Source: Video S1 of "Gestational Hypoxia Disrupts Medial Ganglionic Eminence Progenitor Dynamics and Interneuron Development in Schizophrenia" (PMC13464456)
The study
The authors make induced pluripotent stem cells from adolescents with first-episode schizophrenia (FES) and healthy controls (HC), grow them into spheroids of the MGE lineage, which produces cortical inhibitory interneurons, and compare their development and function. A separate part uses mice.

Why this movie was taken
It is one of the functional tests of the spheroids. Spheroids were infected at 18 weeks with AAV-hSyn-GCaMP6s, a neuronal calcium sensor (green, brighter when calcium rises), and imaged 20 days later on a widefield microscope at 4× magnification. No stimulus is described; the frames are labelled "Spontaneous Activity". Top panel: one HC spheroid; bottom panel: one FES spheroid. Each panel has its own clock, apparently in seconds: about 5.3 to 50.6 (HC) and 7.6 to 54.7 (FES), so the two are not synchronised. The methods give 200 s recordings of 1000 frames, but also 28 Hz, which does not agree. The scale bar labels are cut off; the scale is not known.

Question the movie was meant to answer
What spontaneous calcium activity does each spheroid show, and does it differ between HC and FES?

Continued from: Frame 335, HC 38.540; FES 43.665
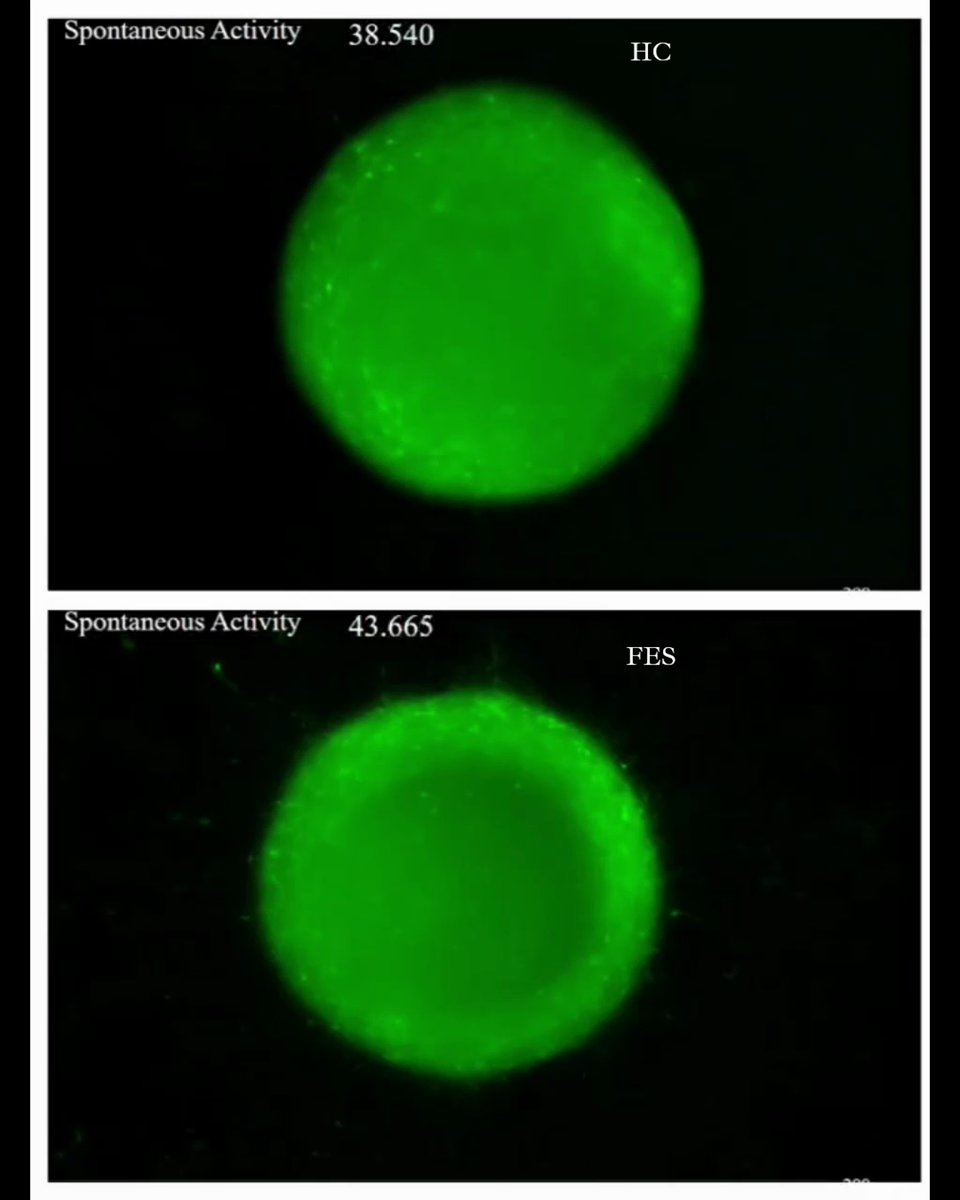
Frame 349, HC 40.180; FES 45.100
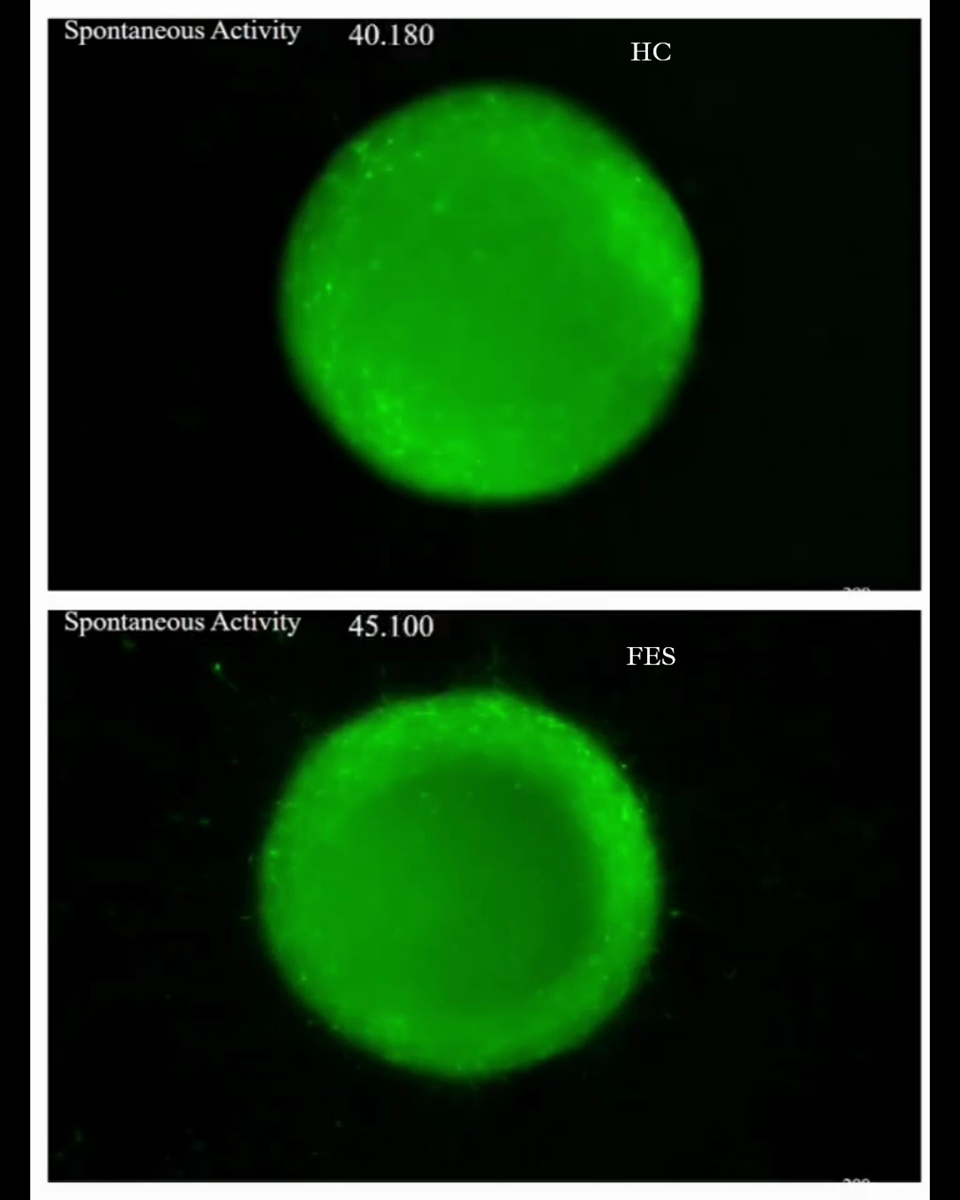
The HC neurons probably fire an eleventh shared burst, within the expected wait. GCaMP6s is low at 38.3-38.54 on the HC clock, is well up by 38.745, clearly high from 38.95 to about 39.77 and begins to ease by 39.975-40.18. The gap of roughly 3.2 s matches most earlier ones.

The whole margin brightens together: its different sides reach half of their rise within one 0.2 s clock step, with no visible front crossing the tissue. In cultured astrocytes, calcium waves carried by diffusing messengers move at only about 9-23 micrometres per second [PMC5640625], and would probably take many seconds to cross a spheroid. Fast electrical recruitment, through synapses or electrical gap junctions, is therefore more likely, although scattered light could hide a small delay.

The FES neurons stay steady from 43.665 to 45.100, with no shared rise. This is shorter than one HC cycle, so it adds little alone but extends the quiet record.

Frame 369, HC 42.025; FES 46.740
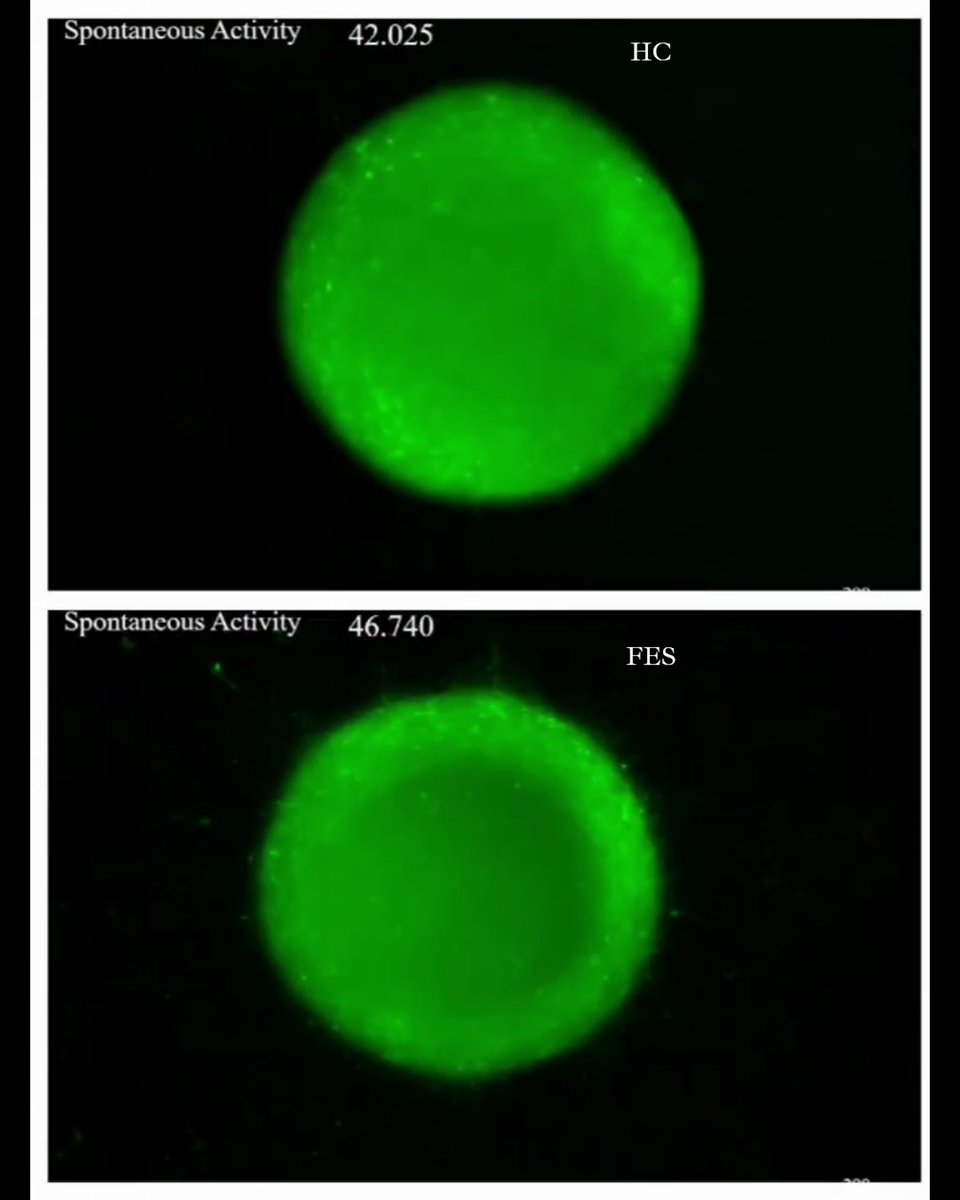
The HC neurons finish clearing their eleventh shared calcium rise and are probably starting a twelfth. GCaMP6s fades to a low around 41.2-41.4 on the HC clock, then is up by 41.82 and higher still at 42.025, all round the margin with a smaller gain in the centre. The peak has not quite been reached.

This gap is about 3.0 s, typical of the series, and the new rise follows the visible fall almost directly. Recovery therefore probably takes no more than 2 to 3 s, and the tissue can refire while calcium is still being cleared. The mean interval is still about 3.2 s, so neither fatigue nor acceleration is evident. Gaps this even suggest strong excitability: in simulated cortical networks, strongly coupled cells burst almost periodically and weakly coupled ones at random [PMC3795681].

The FES neurons show no shared rise from 45.100 to 46.740; this stretch is shorter than one HC cycle and adds little alone.

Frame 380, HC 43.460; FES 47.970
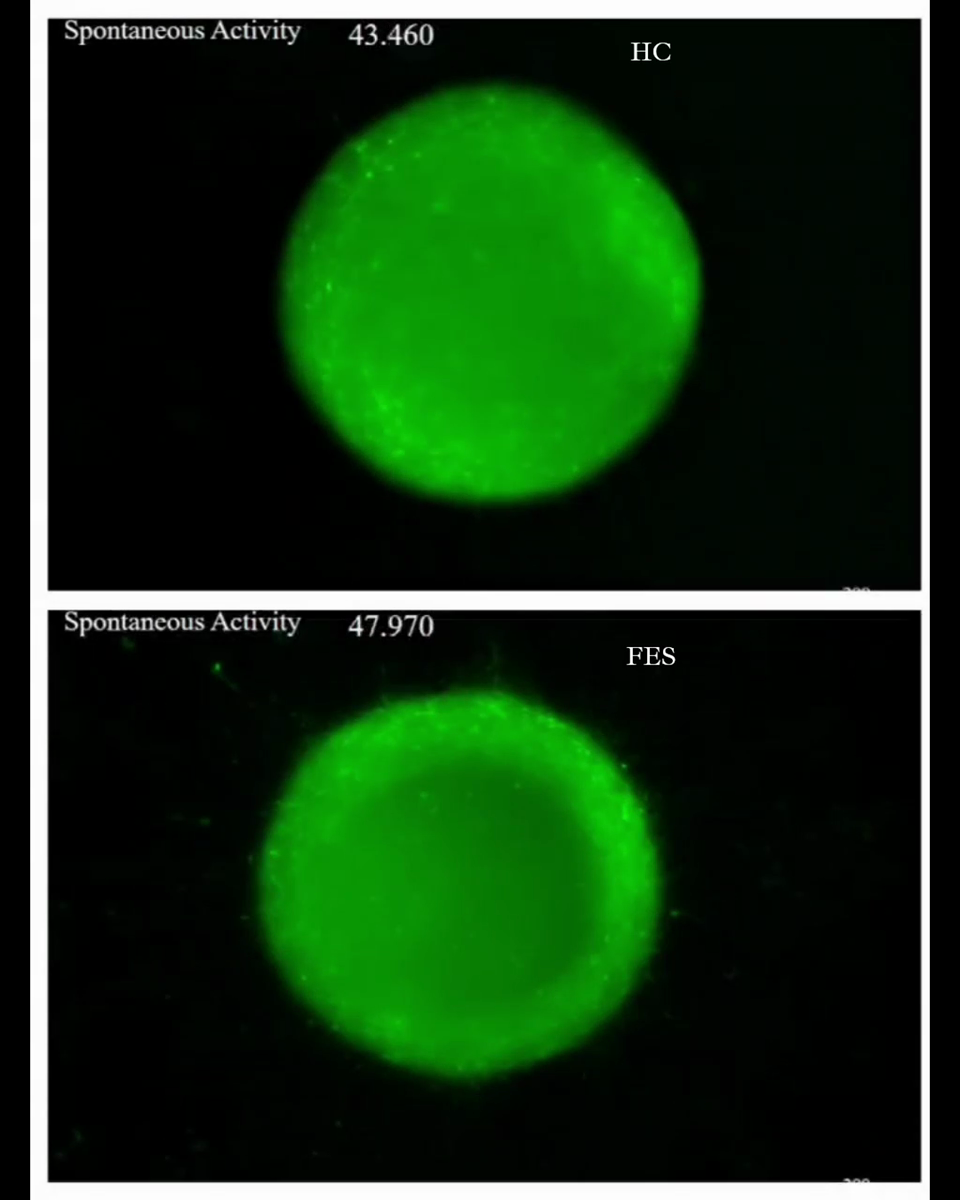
The HC neurons hold their twelfth shared calcium rise briefly and then begin clearing it. GCaMP6s stays high all round the margin until about 42.8 on the HC clock and is lower by 43.05-43.46. The peak had thus nearly been reached at 42.025.

The signal stays near its peak for roughly 0.6-0.8 s. In other neurons, GCaMP6s peaks within a few hundred milliseconds of a single spike and then decays, so this plateau suggests that cells fire repeatedly, or join at slightly different times, keeping calcium entry roughly balanced with removal. Widefield light pooled from many neurons cannot separate these. The fall then probably marks the end of firing, and it is not yet complete.

The FES neurons show no shared rise from 46.740 to 47.970; their rim, interior and outlying processes stay steady. This stretch is too short to add much alone.

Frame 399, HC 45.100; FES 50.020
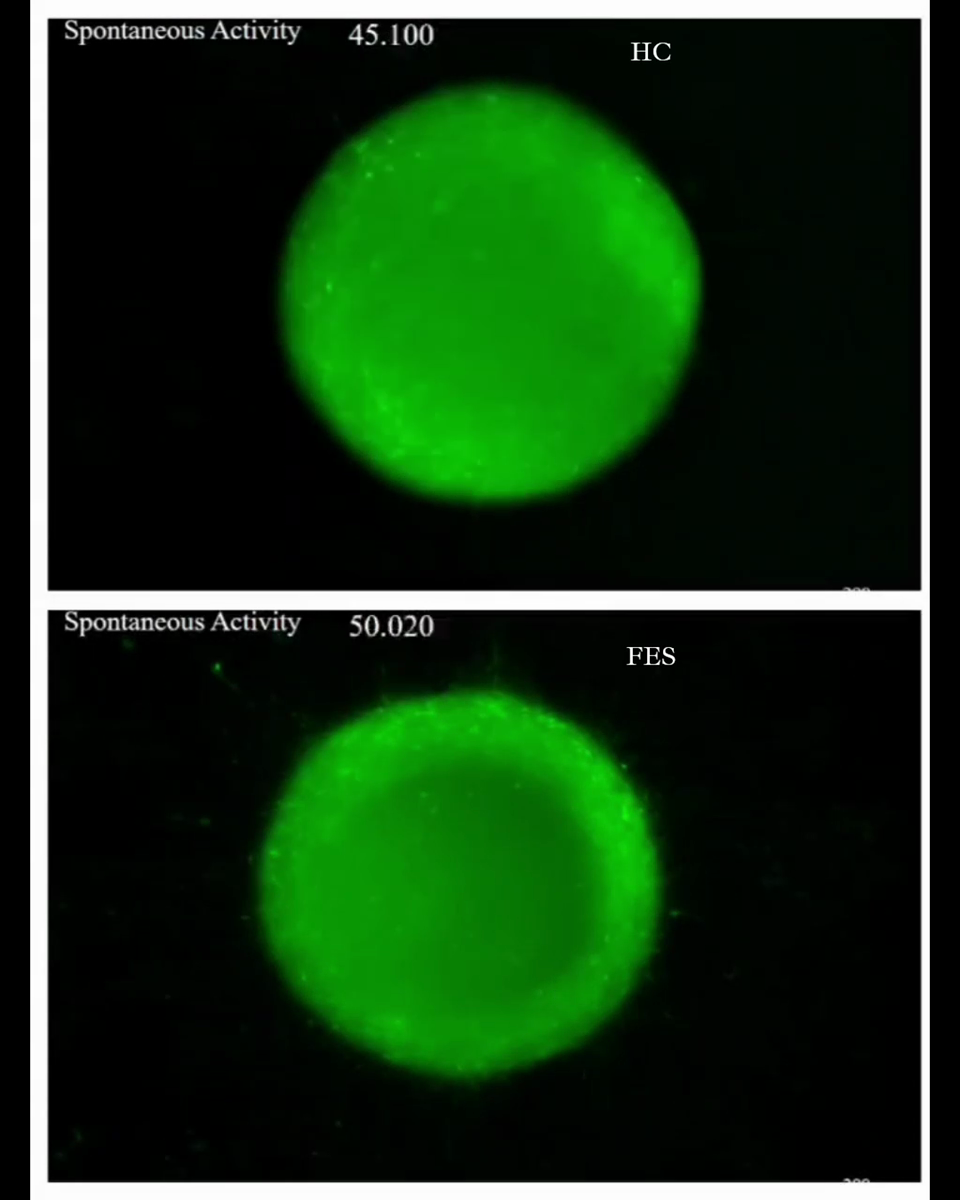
The HC neurons finish clearing their twelfth shared calcium rise and then probably fire a thirteenth burst. GCaMP6s sinks to a low near 44.28-44.69 on the HC clock and is clearly up by 45.100 all round the margin, with a weaker gain in the centre. The gap of about 3.3 s is typical, and onsets still average about 3.2 s apart. That steady average over nearly 40 s suggests that whatever restores excitability keeps pace with each burst. The new rise is diffuse, as before; points near the lower margin blend into it, but momentary image smoothing explains that too well for it to say where the light comes from.

The FES neurons show no shared rise from 47.970 to 50.020. Across about 42 s, similar tissue at the HC pace would have burst about thirteen times, so a matching rhythm of visible size is very unlikely in this spheroid; weak or scattered firing remains possible.

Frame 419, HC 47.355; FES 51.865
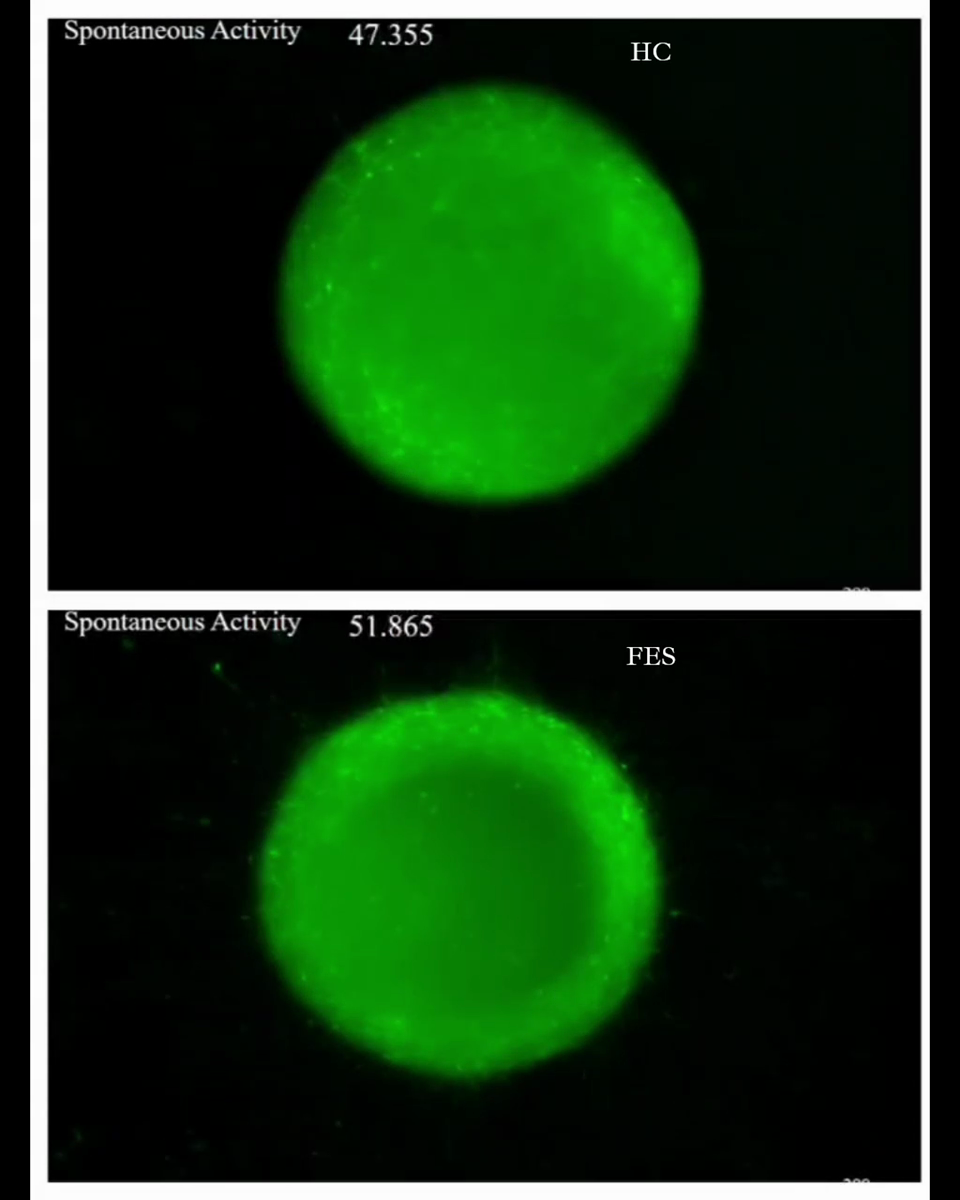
The HC neurons stop firing together and clear the calcium of their thirteenth shared burst. GCaMP6s completes its rise, stays high all round the margin until about 46.1 on the HC clock, eases by 46.3-46.5 and is low by 47.355 though still sinking, while the centre changes less. The brief plateau and gradual fall resemble the twelfth event, suggesting that burst duration and calcium removal are little altered late in the recording. No fourteenth burst has begun about 2.3 s after the last onset, still within a normal wait. Points near the lower margin are distinct again by 45.51, while the diffuse signal is still high.

The FES neurons show no shared rise from 50.020 to 51.865, and their outlying processes stay steady. Their clock then repeats, so the final moment adds nothing about them.

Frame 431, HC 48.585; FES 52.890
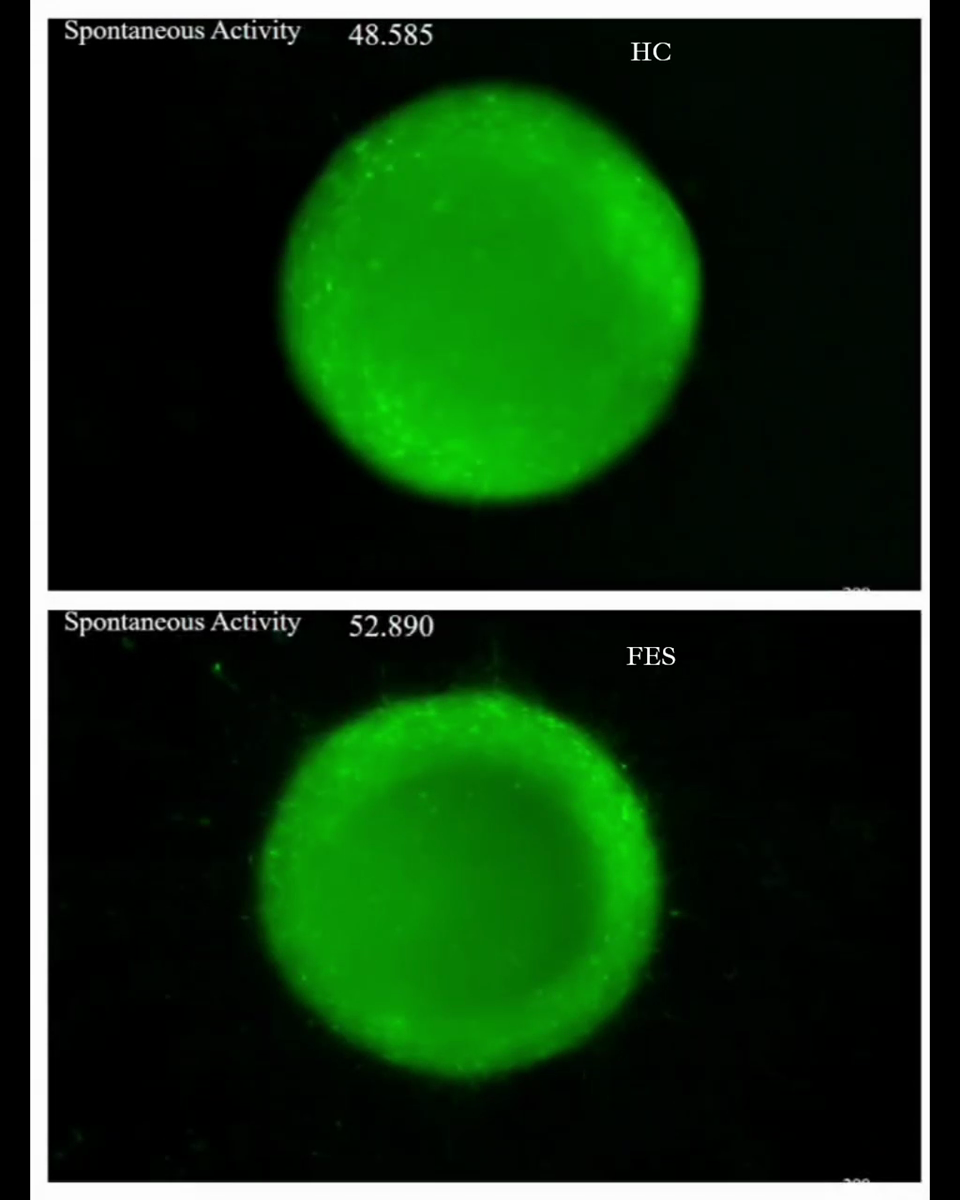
The HC neurons probably fire a fourteenth shared burst, about 2.8 s after the thirteenth. GCaMP6s is still low at 47.560 on the HC clock, is up by 47.765, climbs further by 47.970 and stays high to 48.585, all round the margin. Onsets still average about 3.2 s over more than 41 s, so the tissue keeps recovering between bursts. This rise is among the smallest, about 7-12% along the margin, as after the other short gaps: the burst starts before calcium has fallen far, and the peak is little lower than the last.

The rise occupies a few tenths of a second. That is compatible with calcium summing over several spikes, with cells joining in succession, or simply with the sensor's own rise time. Calcium release from internal stores could also contribute; blocking sodium channels with tetrodotoxin would test whether the bursts need spikes, and GABA-A or gap-junction blockers would test what couples the cells.

The FES neurons show no shared rise from 51.865 to 52.890, but this second adds little alone.

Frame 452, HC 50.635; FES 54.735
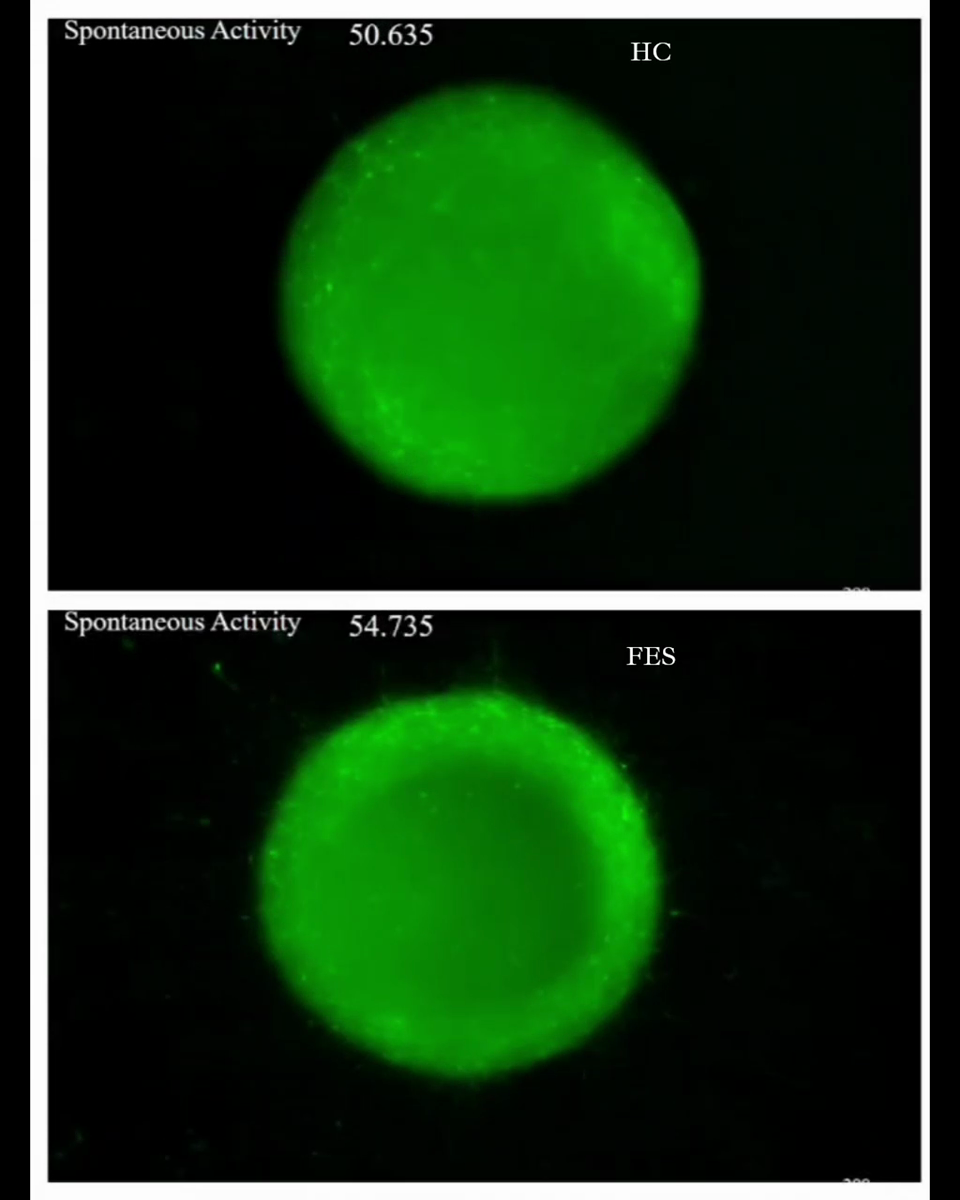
The HC neurons stop firing together and clear the calcium of their fourteenth shared burst. GCaMP6s stays high until about 48.8 on the HC clock, is clearly lower all round the margin by 49.6, and is still sinking at 50.2-50.6. Late clearance therefore still takes roughly 1.5-2 s, with no sign of failing calcium removal. No fifteenth burst has begun about 2.8 s after the last onset, a normal wait.

The FES neurons show no shared rise from 52.890 to 54.735. Over the recording, the HC tissue behaves like a coupled network bursting about every 3 s and gaining roughly 7-27% along its margin each time, while no part of the FES rim or interior rises by even 1% within a second. Weaker coupling, lower excitability or unsynchronised firing could explain this; so could high resting calcium in the bright rim, if it leaves the sensor little room to respond. One spheroid per group cannot attribute the difference to schizophrenia.

